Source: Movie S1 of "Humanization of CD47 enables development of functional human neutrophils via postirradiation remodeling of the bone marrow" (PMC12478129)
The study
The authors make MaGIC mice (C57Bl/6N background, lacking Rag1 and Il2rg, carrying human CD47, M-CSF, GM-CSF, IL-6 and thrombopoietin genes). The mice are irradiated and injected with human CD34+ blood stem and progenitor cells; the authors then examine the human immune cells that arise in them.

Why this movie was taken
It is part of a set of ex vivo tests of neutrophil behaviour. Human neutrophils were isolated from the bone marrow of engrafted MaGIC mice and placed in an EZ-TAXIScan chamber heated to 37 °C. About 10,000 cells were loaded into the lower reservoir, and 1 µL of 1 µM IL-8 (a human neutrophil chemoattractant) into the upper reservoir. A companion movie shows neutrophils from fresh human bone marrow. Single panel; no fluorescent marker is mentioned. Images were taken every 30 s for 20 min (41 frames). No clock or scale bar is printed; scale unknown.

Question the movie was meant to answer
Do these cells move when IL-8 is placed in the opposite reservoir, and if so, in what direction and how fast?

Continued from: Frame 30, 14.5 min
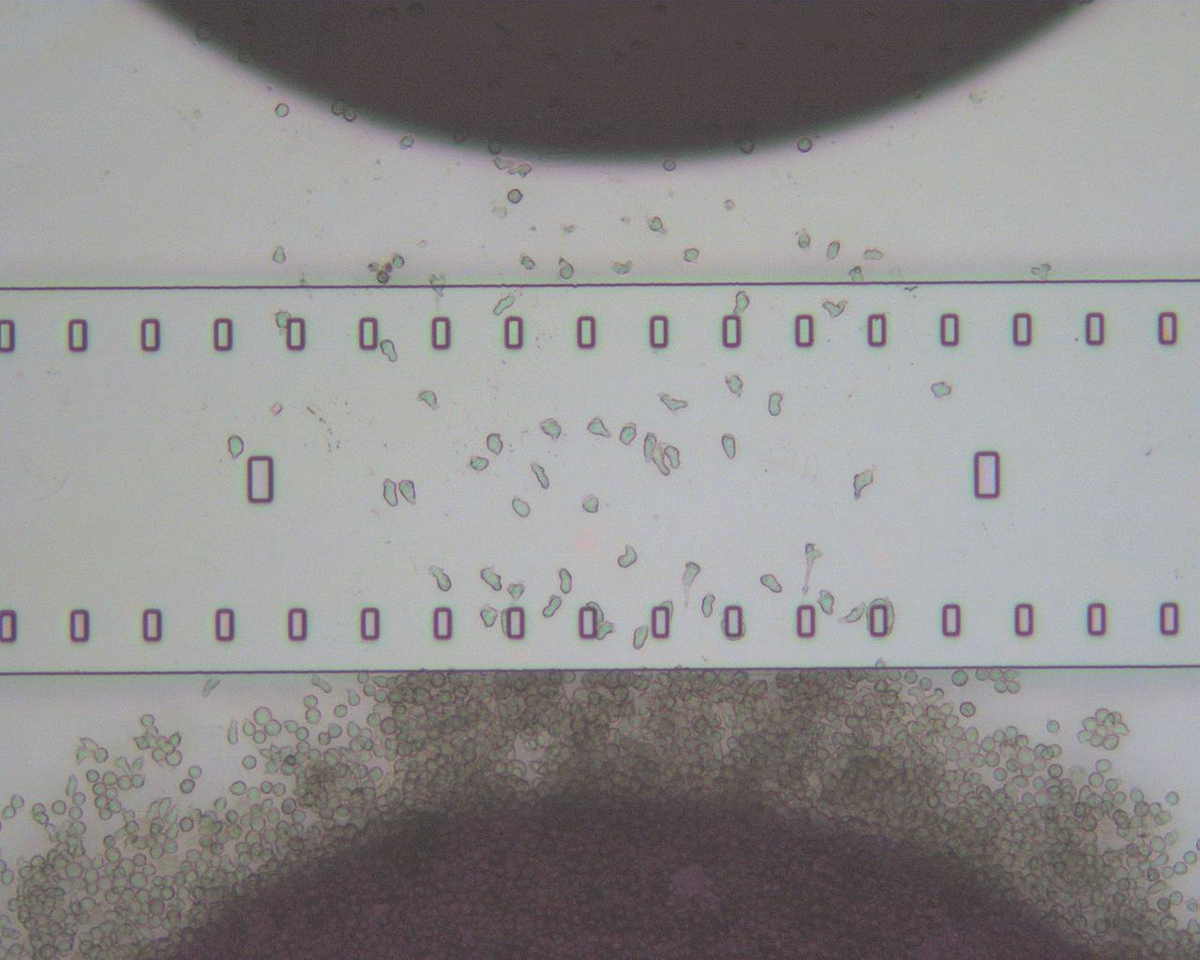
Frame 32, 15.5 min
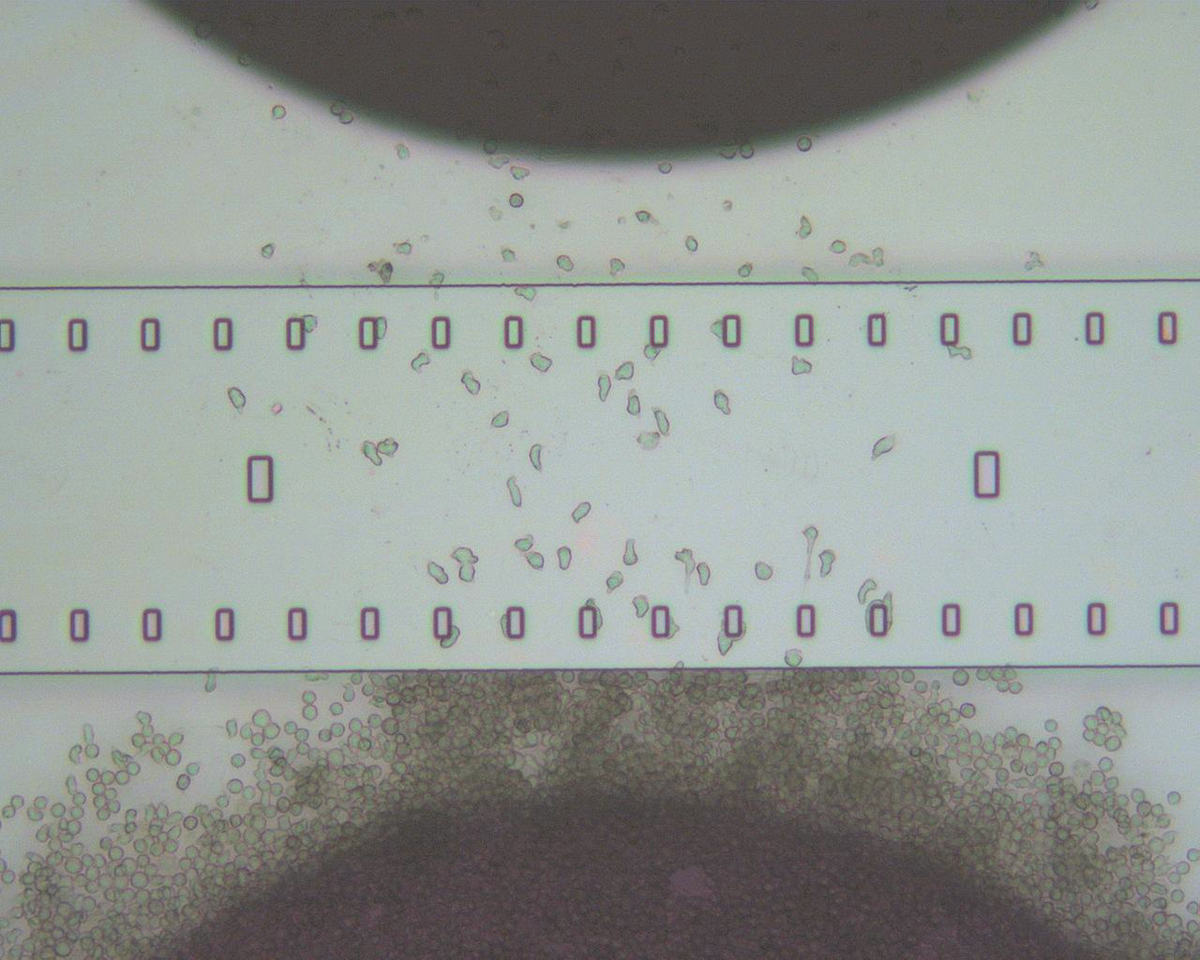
The front of the central band races on toward IL-8 and is reaching the far row, while the rear lags. Several front cells gain 2.5 to nearly four cell diameters in a minute, but two just behind gain only about one, and the straggler still makes no headway. Two of the touching trio separate from a pale, flattened third. At least three cells are now delayed or stretched sideways by far-row pillars, so obstruction recurs there. Two others clear the far edge.

Behind the band, neutrophils past the first row mostly gain one to two diameters. The longest-tailed cell pushes its tip forward about a diameter, mainly in the first 30 s, then almost stops with its tail still stretched, as expected if front traction is balanced by a held rear. The other tailed cell advances less and broadens sideways, probably competing fronts.

About three cells newly enter, so my suggestion of fading recruitment was premature. The pile remains mostly round.

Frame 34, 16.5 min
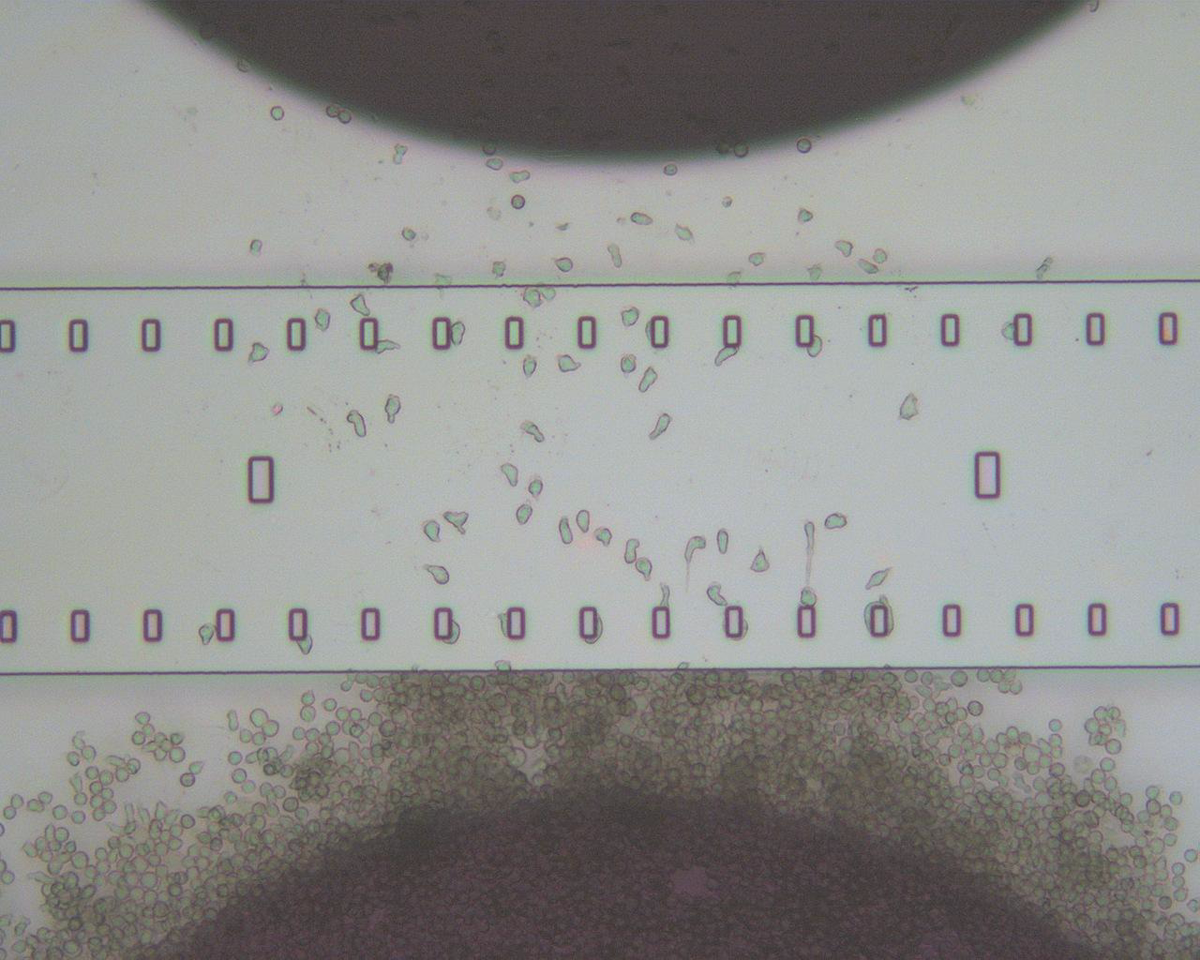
The neutrophils are still migrating strongly toward IL-8, but the advancing column thins out between its front and its slower rear. The front cells near the far row mostly gain about 2.5 to 3.5 cell diameters in the minute. At that row one stretches sideways beneath a pillar, and two others slide about two diameters sideways along or just below the row, so obstacles can redirect cells for a while. The pale, flattened neutrophil left by its neighbours elongates and gains about one diameter, so its stall was reversible.

Behind, two cells hardly move while others gain roughly two to three diameters alongside them, so local gradient strength alone is an unlikely cause. The longest-tailed cell's tip makes almost no gain and its tail stays stretched, consistent with continued rear attachment; a later entrant has climbed past the pillar to the tail's base.

Two flank cells enter, one reaching the first row, and others appear at the edge. Beyond the far edge, most cells creep a diameter or less.

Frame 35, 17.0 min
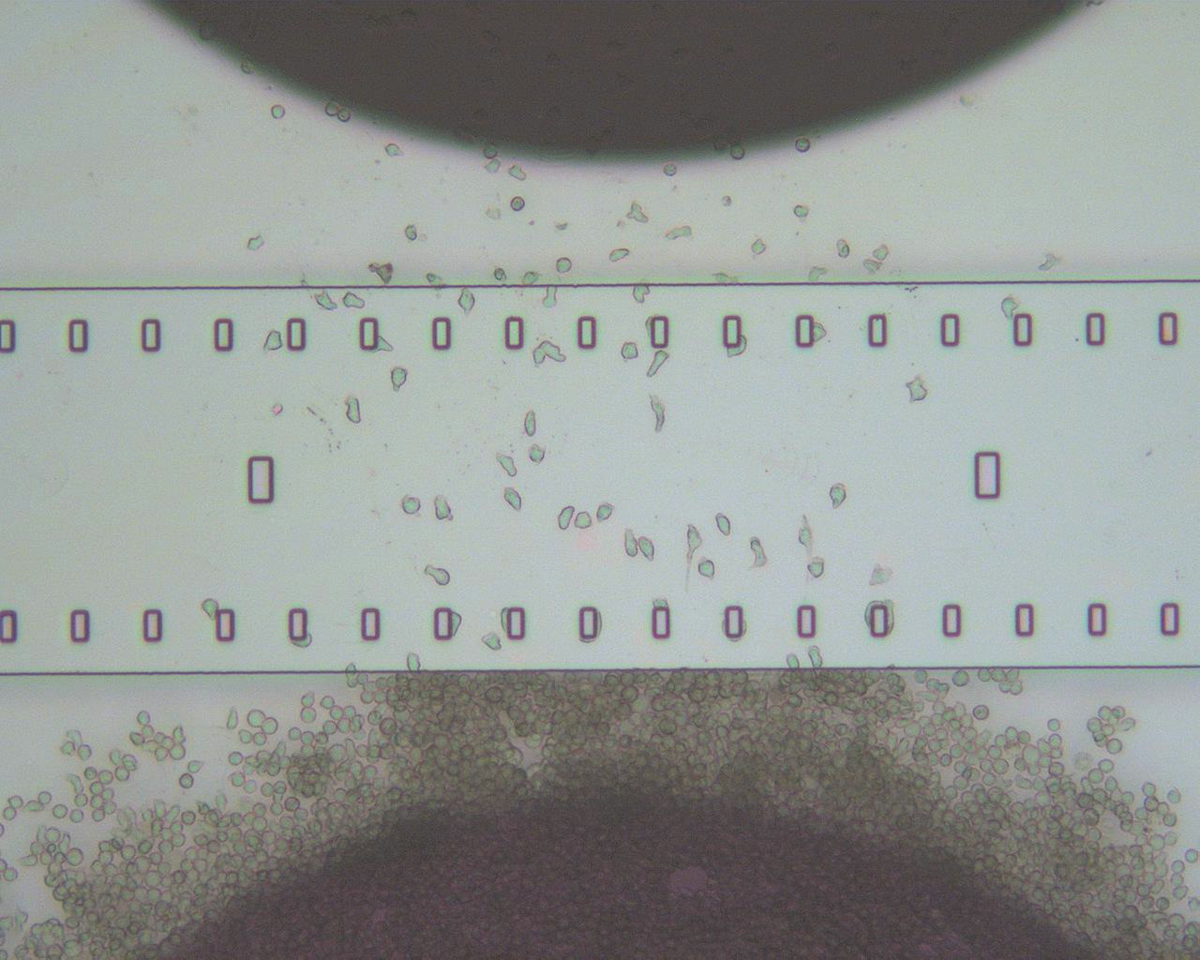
The neutrophils keep migrating toward IL-8, but at uneven pace, and front traction is still poorly matched to rear release in the tailed cells. Many on the open terrace gain about one to two cell diameters in 30 s, including one previously sideways cell that turns up the terrace. The pale cell that had stalled near the far row climbs nearly another diameter in a drawn-out shape, so its recovery continues. The middle cell of a separate central trio makes no headway, as in the preceding two minutes, while its neighbours draw level or ahead.

The longest-tailed cell's tip barely advances while its body thickens and its tail end stays put, so contents may be shifting within a still-anchored cell. The later entrant beside it gains about 1.5 diameters, which argues against a weak local gradient as the cause. A process above a first-row pillar is withdrawn, probably a front without traction.

At the far row, two cells appear to converge beneath a pillar, while a flank cell slips past another. About three neutrophils newly enter; those beyond the edge mostly creep.

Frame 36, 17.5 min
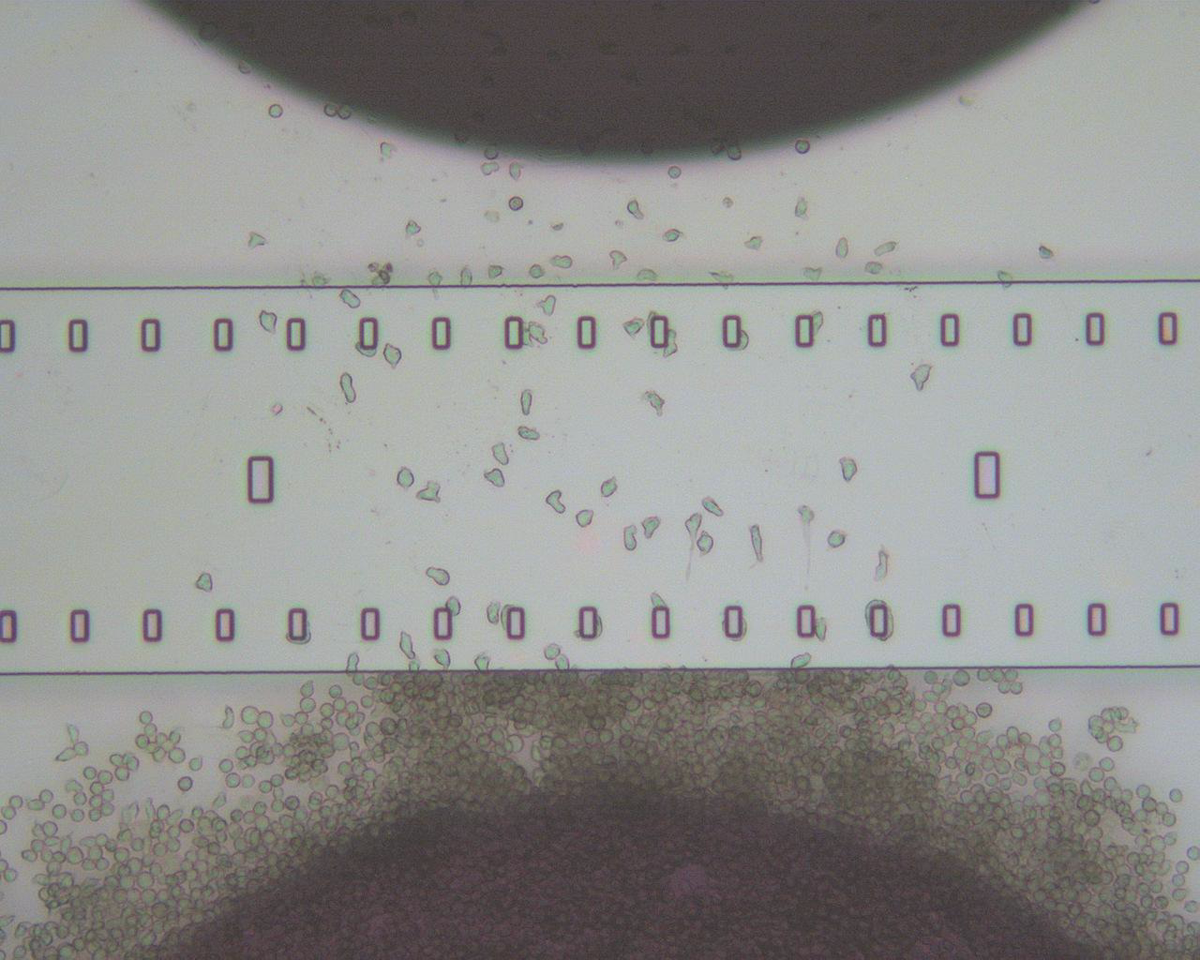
Recruitment rises in a burst: about five neutrophils newly appear at separate points along the central edge, some already elongated, so cells in the pile are still becoming motile this late. They may be sensing IL-8 as it spreads inward, or moving into space vacated by earlier cells, though most of the pile remains round.

On the open terrace, most neutrophils gain about 1 to 1.5 cell diameters. The middle cell of the trio stays put as both neighbours pull ahead, confirming its stall, and a cell just past the first row also makes no progress. The two that converged beneath a far-row pillar now work around its opposite sides, and a flank cell crosses the far edge.

The longest-tailed neutrophil becomes a small head on a thin tail, its tip hardly advancing. Its thickening was therefore temporary, as expected if its contents shift within a still-anchored cell. The later entrant skirts around it and climbs nearly two diameters, so the local cue still works.

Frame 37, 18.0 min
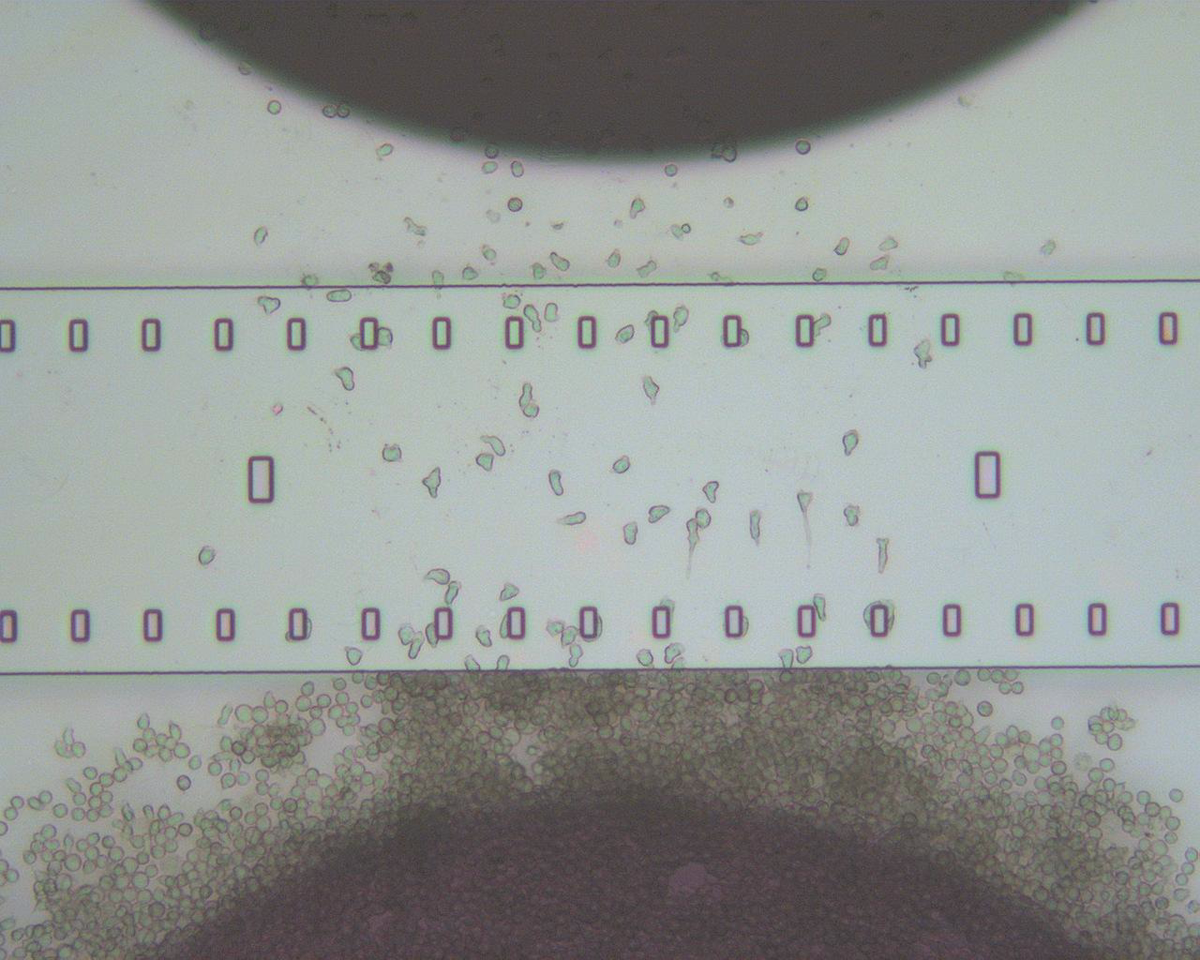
The late burst of recruitment continues, and the previous entrants show that it produces working migrators. About five or six neutrophils newly appear along the central edge, while most of those from the last burst climb roughly 1.5 cell diameters to the first pillar row. They gather there much as the second wave did, so another jam may be forming. One cell just past the row bends sideways without advancing as another comes up against it.

On the open terrace, many neutrophils still gain about 1 to 2 diameters toward IL-8. The stalled cell of the trio now elongates sideways without climbing, perhaps because its front points off the gradient. The longest-tailed cell's tip finally gains about one diameter, and its tail end comes up by slightly more although the tail is still long, so its rear is probably beginning to release. The other tailed cell makes no gain while its neighbour climbs past, again pointing to a held rear rather than a weak cue.

At the far row, one of the two cells at the shared pillar gets clear. Beyond the edge, neutrophils mostly reshape or creep.

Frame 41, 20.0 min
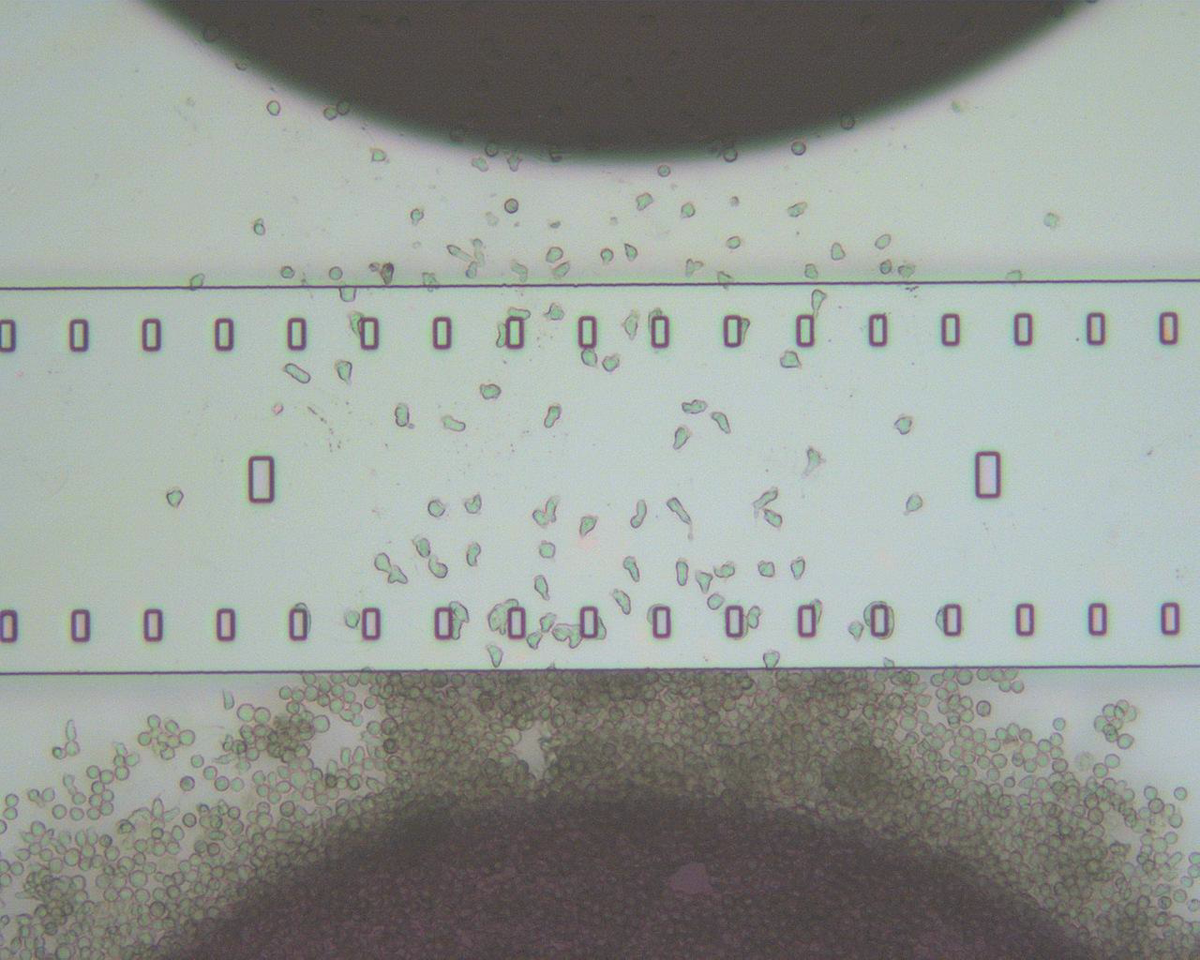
The late entrants have become a working third wave. About twenty neutrophils now spread beyond the first pillar row, many having climbed from the edge at two to three cell diameters per minute. Some still cluster at several central pillars, so the jam I suspected is only partial. Few cells sit at the edge now, though entry has not stopped.

The longest-tailed neutrophil's rear has now come free: its tail end climbs roughly a diameter every 30 s throughout these two minutes, so the tail shortens steadily to a short remnant while the body moves about 2.5 diameters ahead. The other tail also shortens and its end moves up, consistent with gradual adhesion release. The trio's stalled cell only drifts sideways.

Leading open-terrace cells hold about three diameters per minute, or about 30 to 35 µm per minute if this terrace has the device's usual 260 µm length [PMC5374612], and more reach the IL-8 side. The movie thus shows sustained movement toward IL-8 by these mouse-raised human neutrophils, although most of the pile never leaves and excluding dispersal needs a no-IL-8 control.

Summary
Human neutrophils raised in mouse marrow polarise and crawl toward the IL-8 reservoir. In human neutrophils generally, CXCR1/2 signalling through Gi, PI3K and Rac builds an actin-driven front, while RhoA and myosin contract the rear. None of these molecules is imaged here, but the crawling cells show the matching behaviour of advancing fronts and retracting tails.

At 0 min, nearly all cells are round and piled at the terrace edge, with about four already inside. The leader advances from 0.5 min and reaches the far edge by 5.5 min. A second wave enters from about 2 min. Some of it advances as a group by 7 min, while the rest is delayed at the first pillar row, partly by obstruction and crowding, then breaks free from 8 min and forms an advancing band by 12 min. Cells crossing the far edge slow to a creep. A late burst of entry at 17.5–18 min produces a third wave by 20 min, yet most of the pile remains round.

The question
Yes, the cells move, and their net direction is toward IL-8. About nine in ten 30-s steps by moving cells on the open terrace have a component toward IL-8, and by 20 min about twenty-five cells have crossed, not counting objects that emerged at the IL-8 reservoir's rim. Small particles on the far side drift the opposite way early on, so flow does not carry the cells. The fastest hold about three cell diameters per minute; slower cells make one to two, and some stall. There is no scale bar, but if the terrace has the device's usual 260 µm length [PMC5374612], the leader makes about 30 to 35 µm per minute and the typical tracked cell about 25.

The companion movie of fresh human marrow neutrophils, measured the same way, gives similar values: a median path speed of about 25 µm per minute in both, and a median net-to-path ratio just above 0.8. This suggests comparable migration, from one recording of each and with a much sparser starting crowd in the fresh sample. The movie answers direction and relative speed clearly, but the cause only partly. Without a no-IL-8 or uniform-IL-8 control, dispersal from the crowd cannot be excluded.

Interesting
First, neutrophils slow after clearing the far edge, and some round up. Median speed falls to roughly 5 to 6 µm per minute, and the fresh human marrow cells slow there too, so this probably reflects the place rather than a defect of mouse-raised cells. A flatter gradient, lost confinement or receptor desensitisation could each explain it. Varying the IL-8 dose, imaging a tracer for the gradient and measuring surface CXCR1/2 would separate these.

Second, a few cells advance while their tail end lags or stays fixed. One frees its rear by 13.5 min and then climbs at about two diameters per minute; the longest-tailed cell releases only from about 18 to 20 min. Rear release is probably limiting. In the same type of device, human neutrophils with a rear-retraction defect still orient but become elongated and slow [PMC9630475]. Whether integrins or weak myosin contraction is responsible here is a guess. Integrin-blocking antibodies, ROCK inhibition and a low-adhesion coating would test this, with tail frequency compared in fresh human marrow cells.

Third, entry comes in waves, while most of the pile stays round. The pattern is fairly clear; its cause is not. Mixed maturity, slow IL-8 spread, crowding or LTB4 relay could each contribute. Sorting by CXCR2 and CD16, loading fewer cells and blocking the LTB4 receptor BLT1 would distinguish them.

